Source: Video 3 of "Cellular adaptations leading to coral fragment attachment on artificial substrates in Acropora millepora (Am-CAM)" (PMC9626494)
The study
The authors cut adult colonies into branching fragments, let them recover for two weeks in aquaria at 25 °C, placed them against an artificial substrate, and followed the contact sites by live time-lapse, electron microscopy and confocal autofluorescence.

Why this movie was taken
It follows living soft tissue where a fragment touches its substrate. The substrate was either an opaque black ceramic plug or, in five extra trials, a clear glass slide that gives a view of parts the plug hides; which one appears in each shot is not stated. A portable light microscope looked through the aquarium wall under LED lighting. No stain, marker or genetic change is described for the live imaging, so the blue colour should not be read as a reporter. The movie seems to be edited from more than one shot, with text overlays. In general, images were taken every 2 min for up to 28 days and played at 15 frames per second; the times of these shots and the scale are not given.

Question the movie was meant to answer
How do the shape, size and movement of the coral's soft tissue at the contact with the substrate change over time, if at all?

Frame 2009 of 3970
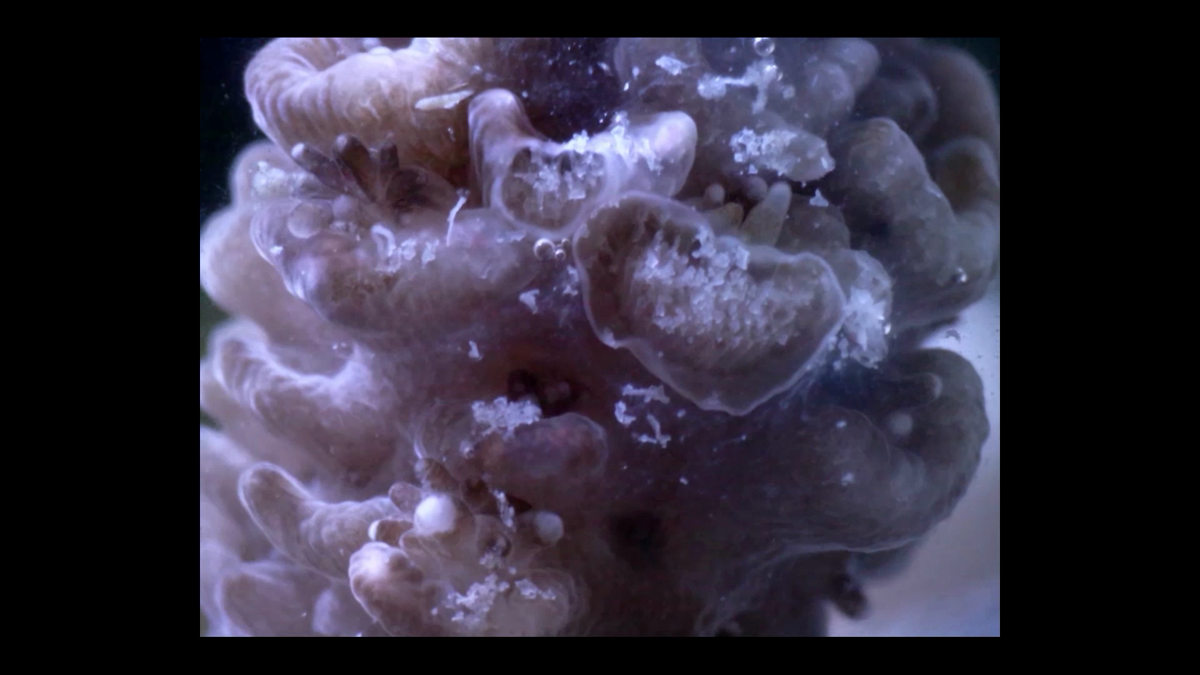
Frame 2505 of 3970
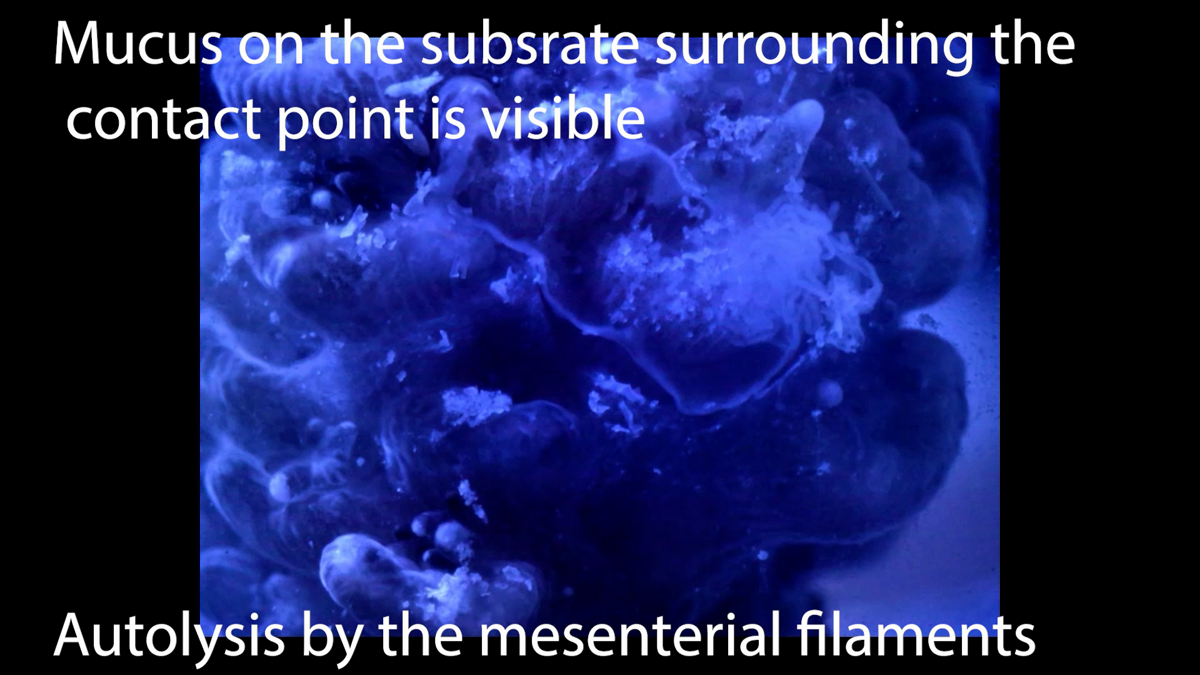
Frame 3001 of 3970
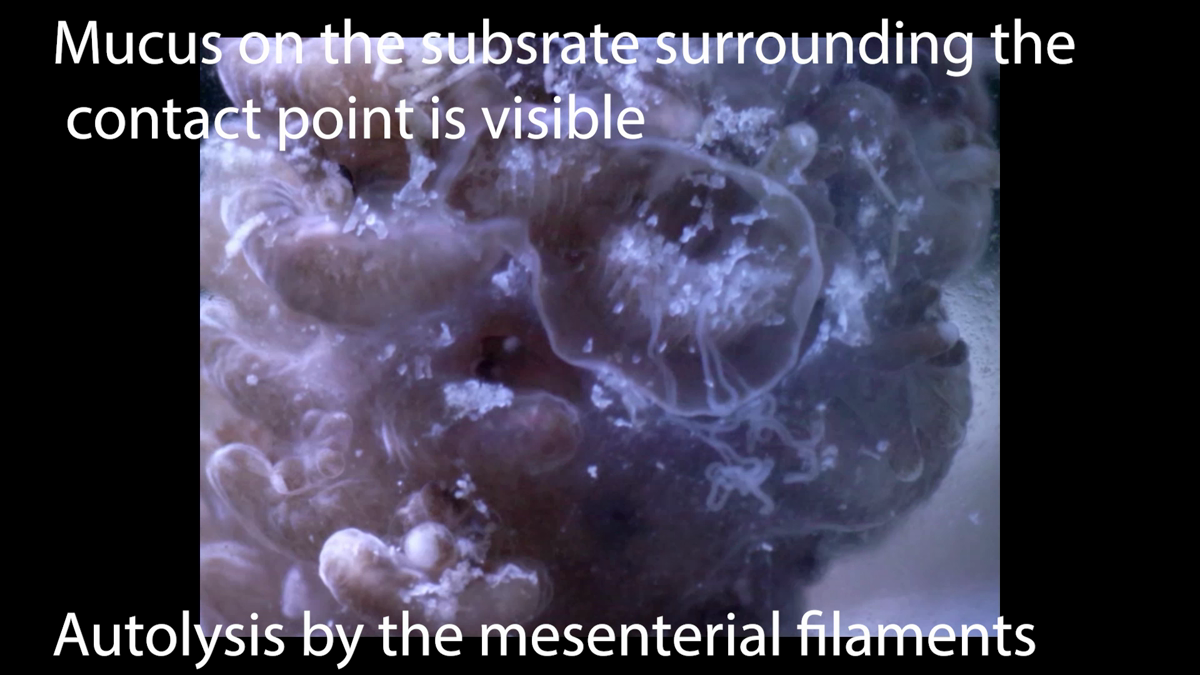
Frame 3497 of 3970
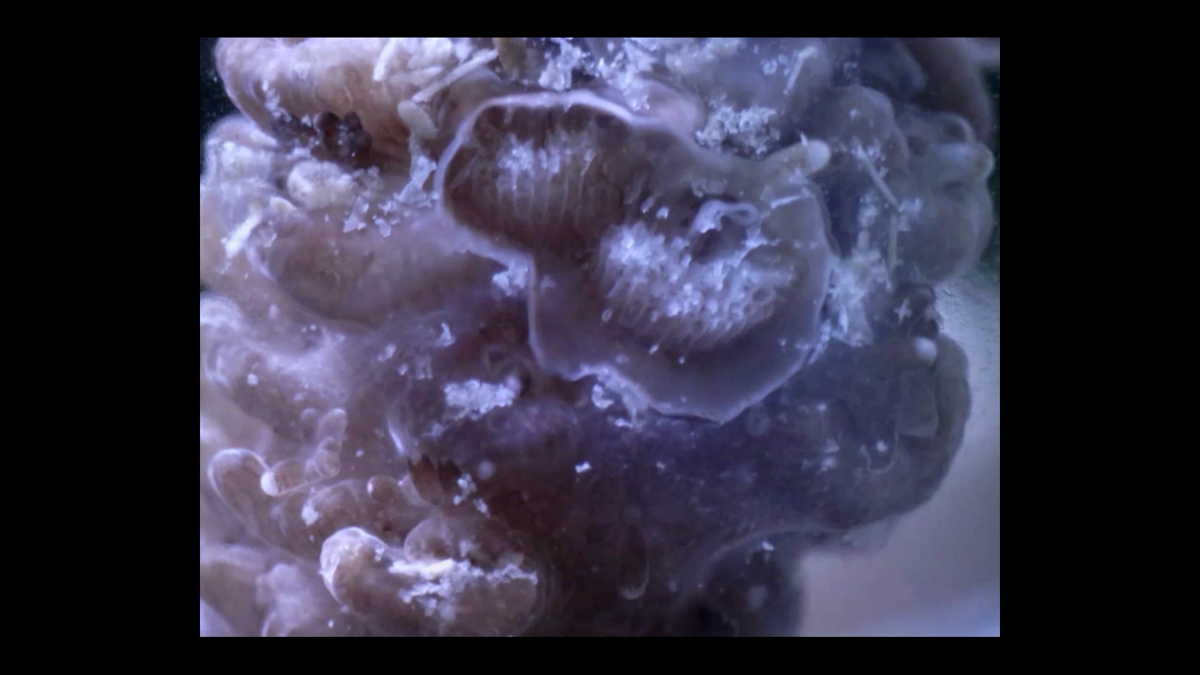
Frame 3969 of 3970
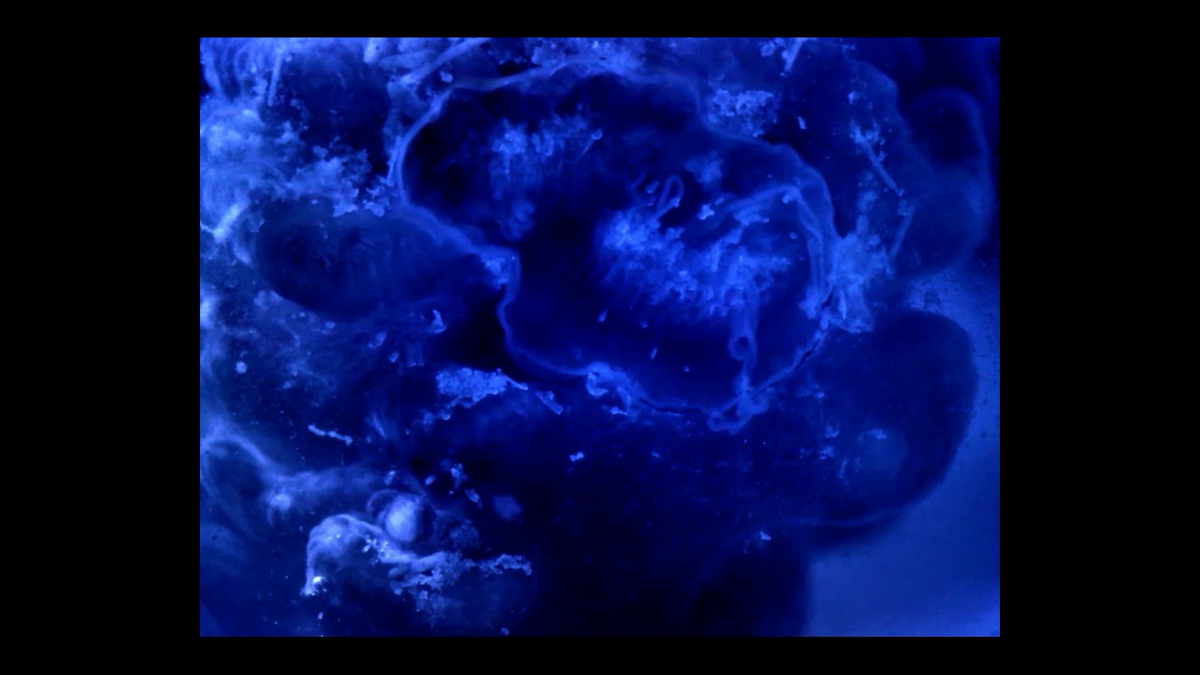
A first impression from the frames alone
The attached sheet may be a sealed chamber, with the glass replacing the missing body wall and filaments moving inside it. Seen: sharply focused mesenterial filaments run like spokes from the wound grains to the rim within the sheet (2948, 3001, 3062, 3175), then continue beyond it. The wound stays grainy while the bright rim around it moves outward. Inference: injury may have opened the gut cavity or its canals, and the torn edge may have spread outward and stuck to the glass like a gasket instead of closing over the skeleton. The filaments would then lie in an opened gut space seen through glass. This would explain how attachment can enlarge without the wound healing, and why filaments reach it so easily. Filaments lying between an intact sheet and the glass is the main alternative.

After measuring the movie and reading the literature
Gut threads inside a coral's glass-stuck tissue ring
In one coral contact spot on a clear surface, digestive threads fan out from the bare wound to the edge of the attached tissue ring and pass beyond it, so the enclosed space leaks, and the movie cannot show whether that space is the coral's opened gut.

The idea that an opened gut is closed by glass cannot be tested here: it needs sections or gut-fed tracer. The one section of an anchor in the source paper, from another specimen, speaks against a torn edge, because its margins are folded body wall and its substrate-facing epidermis is continuous.

What is seen is one ring in one filming block. A coral wound, still grainy, is surrounded by a thin sheet with a bright rim on a clear surface. Digestive filaments emerge among the grains and run to the lower rim. They are detected just inside it in 36 of 36 kept frames and just outside it in 30 of 36, against 1 and 3 of 38 in an earlier control stretch. They are no blurrier inside than outside, which argues against a thick overlying wall but not a thin one.

Several measurements went against the first reader. The movie replays the block: frames of about 2857-3105 return as about 3116-3361, so the second showing is no evidence of recurrence. The rim hardly moves in this block; it spread earlier. A tight seal is contradicted by the filaments beyond the rim.

They also limit my own reading. If filaments squeeze through a narrow gap, they should be bunched inside and splayed outside. That holds in 16 of 19 early frames but only 3 of 7 later ones. Passage under or through the rim is therefore inferred. One of four other movies, Supplementary Video 2, shows the same fan to one rim point; its caption calls this passage through the body wall.

The best reading is a leaky enclosed space reached by filaments through the wound (65%). The main rival, filaments lying between an intact sheet and the glass, is not excluded (about 45%, overlapping). A gut lumen bounded directly by glass is the least supported version (25%).

The source paper already describes a 'weakly sealed' enclosed space, filaments deployed into it, and temporary exits, and its Figure 1e draws filaments inside and outside the ring. The 2025 follow-up, the nearest other paper opened, reports the same sequence in two other corals. What remains is an untested anatomical suggestion about one ring, and a caution that this movie contains duplicated footage.

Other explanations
These overlap, so the probabilities need not sum to one.
(1) Filaments left through the wound or mouth and lie between an intact transparent sheet and the glass. For: the paper says filaments enter the tissue-substrate space and digest the epidermis; continuous epidermis over the substrate-facing side in Fig 5c and thick intact epidermis in contact tissue in Fig 4d. Against: Video 2's caption. About 45%.
(2) Filaments stay inside an intact gut, seen through a thin cleared wall, and exit by body-wall pores. For: Fig 3f openings; contact tissue turning transparent after autolysis in two other species. Against: they emerge among exposed-looking grains. About 25%.
(3) The spokes are folds, mesenteries or mucus. Against: they coil, shift between frames and continue into external tangles. Below 3%.
(4) Recurrence on a second day. Rejected as replayed footage.

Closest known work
PMC9626494 (source, opened): same enclosed, weakly sealed ring, filament deployment inside and outside it, and exits through temporary openings; it differs in treating the rim as intact enlarged body wall around a tissue-substrate space, with epidermis digested later and gastrodermis probably kept.
PMC12567118 (2025 follow-up, Montipora mollis and Pocillopora verrucosa, opened in parts): nearest other paper; same sequence of wounds, spreading, filament autolysis leaving transparent tissue, and a contact interface 'sealed off from the surrounding water column'. It says wounds recover before spreading.
Left as new: only the untested idea that glass stands in for the missing wall of an opened gut.
Abstract openings only: PMC5322752 (sea anemone acontia ejection); PMC5627507 and PMC5241827 (live imaging of coral calcifying space).

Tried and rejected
Recurrence on successive days: the second block is a replay. Rim advance during the window: not seen. Stable pores in the rim: crossings shift, and inner spread is smaller than outer in only 3 of 7 later frames. Telling whether a filament is in front of or behind the rim by brightness: inconclusive, both are translucent and white. Timing by the light cycle: blue-light spacing changes from about 150-175 to about 260-310 frames near frame 2199, so no hours are given.

